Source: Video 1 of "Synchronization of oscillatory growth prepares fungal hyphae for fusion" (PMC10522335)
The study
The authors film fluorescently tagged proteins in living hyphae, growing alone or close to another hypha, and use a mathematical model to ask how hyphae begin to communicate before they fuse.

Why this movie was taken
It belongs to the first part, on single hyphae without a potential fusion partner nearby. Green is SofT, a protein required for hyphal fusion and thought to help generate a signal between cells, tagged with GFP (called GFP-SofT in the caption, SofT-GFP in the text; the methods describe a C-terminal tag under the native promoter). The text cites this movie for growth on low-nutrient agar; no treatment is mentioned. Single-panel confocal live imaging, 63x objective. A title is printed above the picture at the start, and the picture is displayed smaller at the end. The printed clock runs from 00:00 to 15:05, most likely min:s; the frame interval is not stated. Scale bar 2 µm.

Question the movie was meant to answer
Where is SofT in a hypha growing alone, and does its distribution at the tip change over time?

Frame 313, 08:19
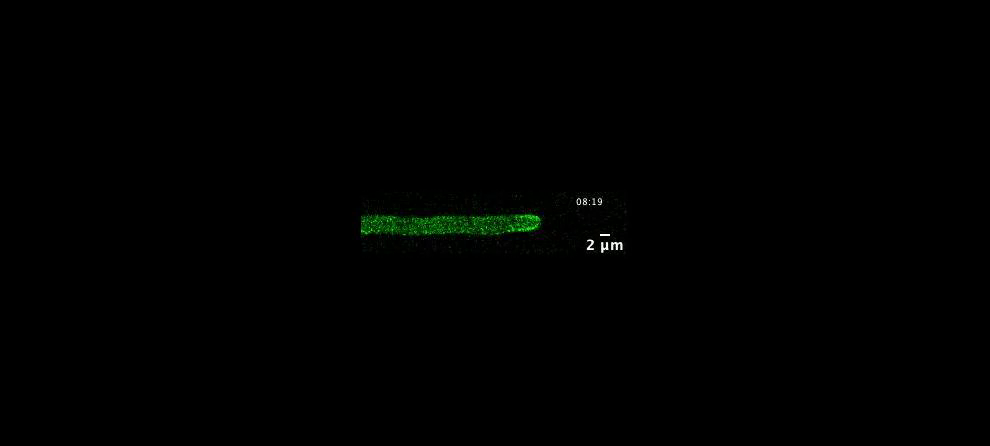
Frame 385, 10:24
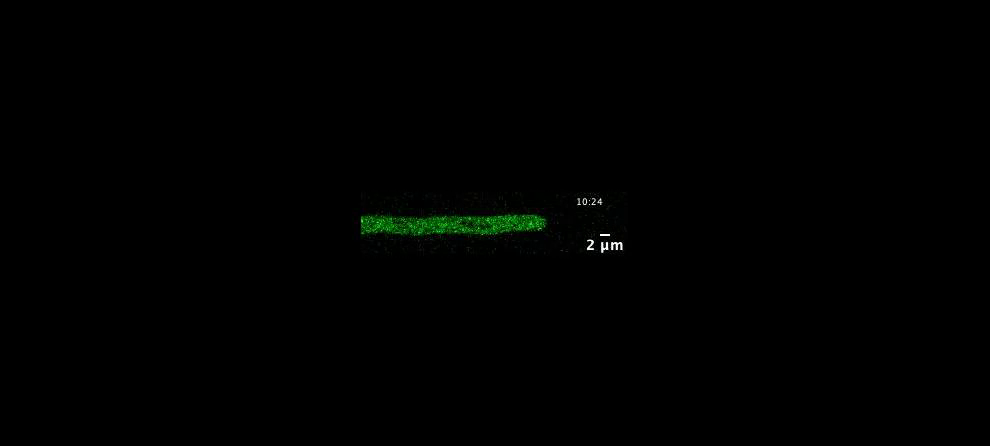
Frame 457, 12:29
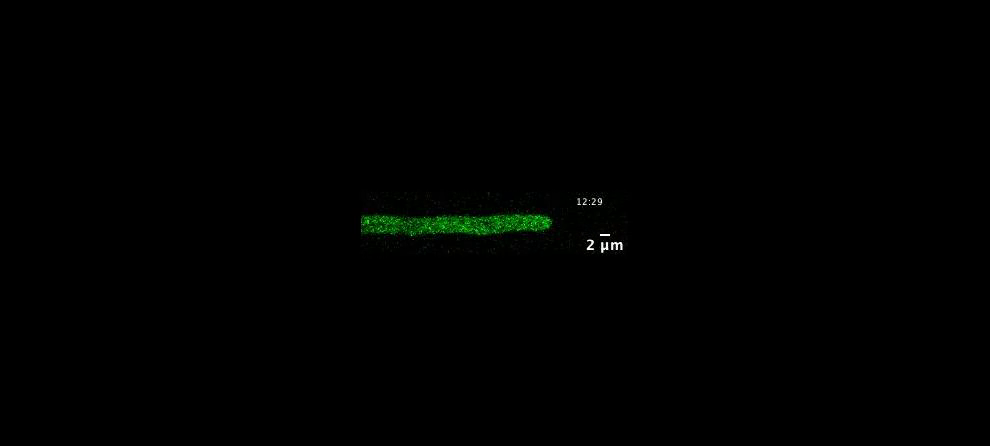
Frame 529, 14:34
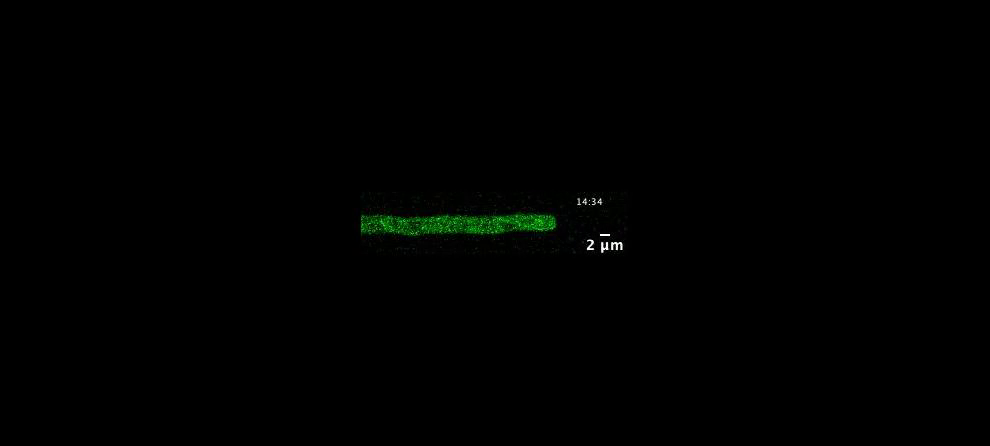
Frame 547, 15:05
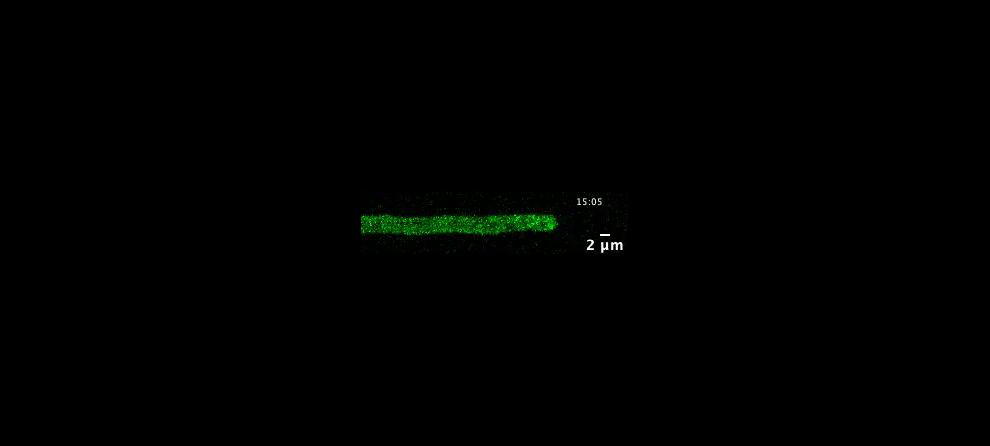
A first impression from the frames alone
SofT edge signal far behind the tip rises in step with the apical crescent, suggesting a cycle that involves much of the cell end in view. Seen: at 08:30, 11:06 and 13:31-13:42 the side edges sharpen well behind the apex while the interior there dims by about 25-30%, at the same 10 s sampling points as the tip crescent. Slighter shifts occur in pulses two and three. Inference: SofT binding may be switched on nearly together along more than 20 µm, and not only at the growth site. Slow diffusion of a trigger from the tip would be expected to produce a visible delay, so a rapidly spreading signal (calcium, voltage, kinase wave) or a clock distributed through the cytoplasm is possible. The tip would then be the most sensitive site of a wider oscillation. A synchronous change of focus remains the main alternative.

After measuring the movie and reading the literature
Fusion protein pulses along whole fungal cell end
In lone fungal threads, the fusion protein SofT leaves the cell interior and gathers at the cell edge in regular pulses that come almost together along the 26 to 46 micrometres in view, and not only at the growing tip where the authors measured it.

Tests that could not be run come first. SofT was never filmed with a plain membrane marker, free fluorescent protein, z-stacks or calcium, nor faster than about 7 s. So what drives the pulses is open, and Video 1 alone cannot exclude focus changes.

SofT is needed for hyphae to fuse, and the authors show that it visits the tip of a lone hypha about every two minutes. I asked whether the sides far behind the tip pulse as well.

They do. In Video 1, in 6 of 6 pulses, the interior darkens in every strip from 5 to 26 um behind the tip. The outer rim 10-26 um back gains 12-34% as the core loses 12-34%. The first three pulses are weaker, and a wider edge band is clearly raised in all rear strips in only 2 of 6. Rear and tip are in step at zero lag (r 0.80-0.93). The interior dip may come 2-5 s late at 14-26 um, less than one frame.

Two further lone hyphae agree. In video 7, 5 of 5 pulses show rim gain and core loss 16-46 um back. In video 4, rim gain and core loss occur in 6 of 6, but in its last two pulses the wide rear edge band is flat. A hypha approaching a partner (video 5) agrees over a short length.

The second colours test focus. At SofT peaks in video 7 the MakB core stays at 0.90-1.08 of its flanking frames, and ChsB in video 4 at 0.94-1.11. Some readings are less clean: MakB's rim rises 6-13%, MakB's edge contrast has its own rhythm about 27 s earlier, and ChsB's wide-band contrast correlates with SofT. I therefore leave 4% for focus. A tip that simply drains SofT should not brighten the distant rim, yet the rim gained light in 17 of 17 pulses.

Calcium rises together along one hypha in video 10, weakening with distance and slightly tip-first, and EGTA stops SofT tip pulses. This makes calcium a candidate only; 7-10 s sampling cannot separate a fast wave from a distributed clock.

The paper's text and plots concern tips, although Figure 1e shows outlined sides without comment. The nearest paper opened reports that a Neurospora SO partner oscillates in phase at all tips of a fused unit. What remains new is that the side cortex and cytosol far behind the tip take part, counted in three lone hyphae.

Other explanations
1. Synchronous focus change: about 4%. For: Video 1 has no second channel; far width at a fixed threshold drifts up over time, so slow focus drift may explain the stronger rear signal late; the ChsB wide-band correlation. Against: in video 7, MakB core does not fall with SofT (5 of 5 pulses), and its E/I rhythm is about 27 s out of step. 2. Tip sink drains the cytosol and exposes a constant cortex: about 4%. For: wide edge band flat in video 7 and in early Video 1 pulses. Against: the outer rim itself gains light in 17 of 17 pulses tested in three hyphae; draining 46 um by diffusion should take minutes (inference, assumed D near 5 um2/s), but the dip lag there is -5.8 to +1.4 s. 3. Small swelling of the hypha during pulses: about 2%; it could lift an outer rim at fixed position, and the slight MakB rim rise would fit, but it would not lower the SofT core by 12-34% while leaving MakB core. 4. Lamp flicker, compression or display scaling: under 2%; tip edge and interior change in opposite directions in the same frames. 5. Slow trigger diffusing from the tip: not favoured, no delay growing with distance in video 7; a few seconds' delay is below the sampling.

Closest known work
PMC10522335 (source; opened): same protein and pulses, text and plots at tips; whole-side signal visible in Fig. 1e but undescribed. Nearest other: PMC13075794 (opened, keyword passages): EOP-1, a SO partner in Neurospora, oscillates at tips of isolated germlings, and all growing tips of a fused unit recruit it together ('the entire unit oscillates in phase'). Same: cell-autonomous, cell-wide phase. Differs: other protein and species, tips rather than the side cortex. What is left as new: the side cortex far behind the tip takes part in each SofT pulse, with a matching cytosolic dip out to 46 um and no delay beyond a few seconds. Seen only as abstract openings: PMC4238974 (HAM-5/MAK-2 and SOFT alternate at germling tips), PMC12069525 (exocytosis in subapical Trichoderma cells). Fleissner 2009 and Haj Hammadeh 2022 were not found to open, so this novelty is unchecked against them.

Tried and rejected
First segmentation cut the tip at the crop border, redone. First video 7 run took the scale bar as the tip, redone. In video 4 tip detection stuck at the crop border, so strips are fixed in the image; its sampling is 28 s, so it says little on timing. My peak finder missed the first video 4 pulse (a check tests 5, a check tests 6). Video 5's tip reaches the crop edge late; supporting only. RimA (29 s sampling, another hypha) strip correlations 0.05-0.30: weak negative control. In video 4 the two last pulses (15.6 and 18.9 min) show flat or mixed rear edge-band change (0.94-1.12) and only 6-22% interior loss, and by eye the rear outline is weaker there. 'Pulses spread rearward over time' in Video 1 rejected as a biological claim: video 4 shows the opposite trend and focus drift could explain it.

